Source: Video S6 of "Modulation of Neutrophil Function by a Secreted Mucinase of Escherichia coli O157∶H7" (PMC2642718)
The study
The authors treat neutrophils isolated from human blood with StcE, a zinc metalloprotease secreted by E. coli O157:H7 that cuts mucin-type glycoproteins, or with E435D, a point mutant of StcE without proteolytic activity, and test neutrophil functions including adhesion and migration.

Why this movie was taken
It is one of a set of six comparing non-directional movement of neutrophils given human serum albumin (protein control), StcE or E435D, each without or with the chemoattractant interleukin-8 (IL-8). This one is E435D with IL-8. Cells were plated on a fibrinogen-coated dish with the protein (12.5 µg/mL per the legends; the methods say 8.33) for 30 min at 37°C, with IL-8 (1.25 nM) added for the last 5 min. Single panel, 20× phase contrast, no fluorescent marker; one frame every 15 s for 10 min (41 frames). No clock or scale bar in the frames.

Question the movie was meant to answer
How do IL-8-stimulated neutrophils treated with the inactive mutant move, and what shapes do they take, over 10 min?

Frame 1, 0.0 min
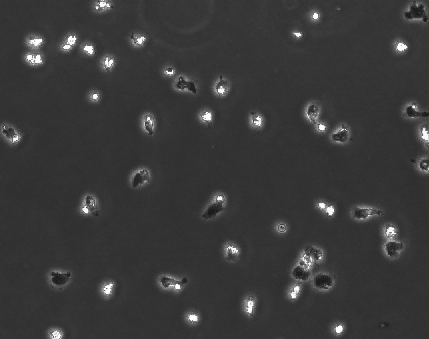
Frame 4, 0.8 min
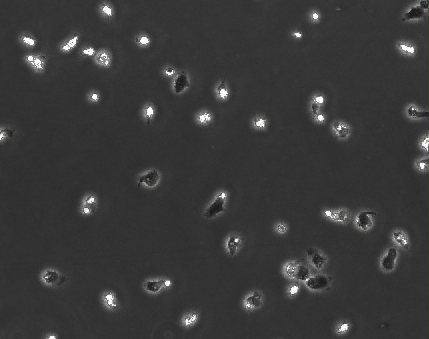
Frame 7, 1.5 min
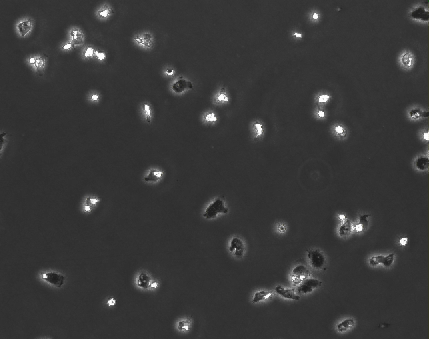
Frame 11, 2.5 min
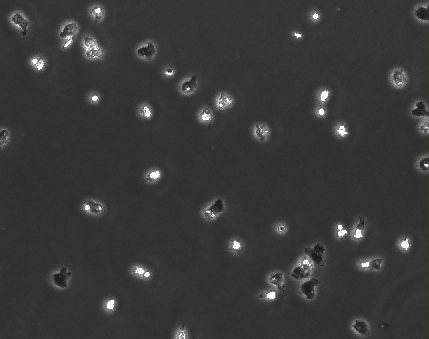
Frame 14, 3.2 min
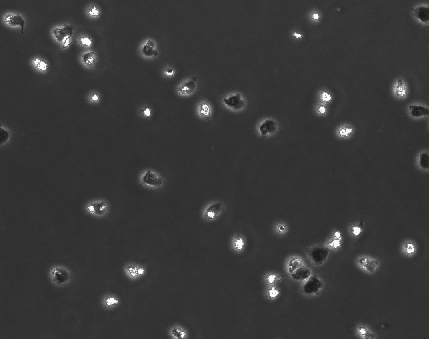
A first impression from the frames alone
Protease-dead StcE does not restore albumin-like movement. Measured (summary): cells given E435D with IL-8 move a median of about a quarter of a cell length per minute. That is close to active StcE with IL-8 and well below albumin with IL-8. Background knowledge: an inactive StcE mutant still binds mucin domains. Inference: binding or bridging of surface mucins such as CD43, or a contaminant shared by both protein preparations, may slow neutrophils without any cleavage. E435D would then not be a neutral control. There is one movie per condition, so a dish or donor effect remains possible.

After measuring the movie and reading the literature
Inactive protease also slows neutrophils, as paper reports
In these movies, human neutrophils given a bacterial protease that can no longer cut crawl at roughly half to two-thirds the speed of albumin-treated cells, much like cells given the active enzyme; the source paper already measured this and explains it by binding to surface mucins.

Neutrophils crawl by pushing out a front and pulling in a rear; if they stick too tightly they slow. The question was whether StcE that cannot cut still slows IL-8-stimulated cells.

What could not be tested comes first. There is one dish per condition, no mutant lacking binding, and no film of heat-inactivated protein. The movies show slowing; they do not show its cause.

The slowing is seen. E435D+IL-8 cells move a median 5.3 pixels per minute, 0.23 cell lengths, against 5.5 for active StcE and 11.6 for albumin. The first reader's numbers hold. But the albumin benchmark is contaminated: 21 of 50 tracks in albumin and 8 of 47 in albumin+IL-8 are straight and fast, against none in the four protein movies. They run parallel while a particle stays still, so they are carried by medium, not crawling. With passive tracks removed, albumin+IL-8 is 10.4, and E435D is at 0.51 of that: 43 of 46 E435D tracks lie below the albumin median, while 4 of 27 albumin tracks lie below the E435D median. Without IL-8, 44 of 44 do. E435D and StcE cannot be told apart (p=0.48).

Some results weaken this. Across 100 exclusion settings the ratio runs from 0.48 to 0.71, and at the harshest, with as few as 11 albumin tracks, p reaches 0.22. The movies alone therefore fix the direction better than the size. Replication rests on the paper.

The source paper reports this result. Its text says StcE and E435D both reduced migration even with IL-8, citing these videos. Figure 6B shows about 0.24 um/s for albumin and 0.16 for both proteins over four experiments, a ratio near 0.65 against my 0.59 by the same measure. Its albumin tracks lack the streams.

The reader's binding mechanism is the authors' too. E435D raises adhesion like StcE, while heat-inactivated StcE does not; transwell migration agrees. E435D lies with CD43 at the cell rear, though vehicle cells also gather some CD43 there. StcE beads pull down bands matching CD43 and CD45, and StcE hardly binds fibrinogen. Endotoxin was removed; a heat-labile contaminant stays possible. I put binding-driven over-adhesion at 0.8 and CD43 as main target at 0.6. The reader's alternative, a shared contaminant, is not favoured, so the interpretation is partly supported.

Verdict: real, and already published in the source with its explanation. The only addition is technical: raw tracking of the albumin videos includes flow-carried cells. Interest is low.

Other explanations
1. Flow artefact in the albumin movies makes the whole gap: for, 21 of 50 and 8 of 47 swept tracks in HSA and HSA+IL-8, and harshest exclusion gives ratio up to 0.71 and p up to 0.22; against, ratio 0.46-0.52 under three set rules, never above 0.71, and Fig 6A tracks lack the streams. About 0.05.
2. Contaminant in both preparations (endotoxin): for, both recombinant; against, endotoxin removed and routinely <1 EU/mL, heat-inactivated StcE inert for adhesion and transwell. Heat-labile contaminant not excluded. About 0.05.
3. Residual cutting by E435D: against, L10 epitope kept with E435D and lost with StcE, no clear burst (Fig 3B). About 0.02.
4. Dish or donor effect: one dish each; against, the no-IL-8 pair agrees and the paper has four experiments. About 0.04.
5. Bridging to fibrinogen: against, ELISA signal with StcE barely above the no-StcE curve (Fig S2); StcE only was tested, not E435D. About 0.04. Crosslinking mucins on the same cell belongs to the main explanation.

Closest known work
PMC2642718 (opened; source): same finding, same movies, same interpretation, with replicates and heat-inactivated controls. Nothing is left as new in the finding; only the technical note on flow-carried cells is additional. PMC9209528 (opened): inactive StcE E447D keeps mucin-domain binding; same principle, enrichment reagent, no migration. PMC10464970 (opened): E447D on Calu-3 cells does not enhance viral entry while active StcE does; a different readout where the inactive mutant acts as neutral control. PMC4176022 (not opened, abstract): other E. coli proteases cleave leukocyte O-glycoproteins; concerns cleavage. PMC3808352 (not opened, abstract): uropod retraction defect in filamin-A-null neutrophils; different cause.

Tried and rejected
Stage drift: rejected, stationary particle while cells stream. Flow as the whole cause: not supported under three set rules, but the harshest of 100 settings loses significance. Debris dragging down the E435D median: 1 debris-size track, median unchanged at 5.3. E435D versus StcE difference: not found (p 0.48-0.93). Limits: um/px was assumed, so absolute um/s are not used; the passive/crawling split is a heuristic; tracks in clusters may swap.

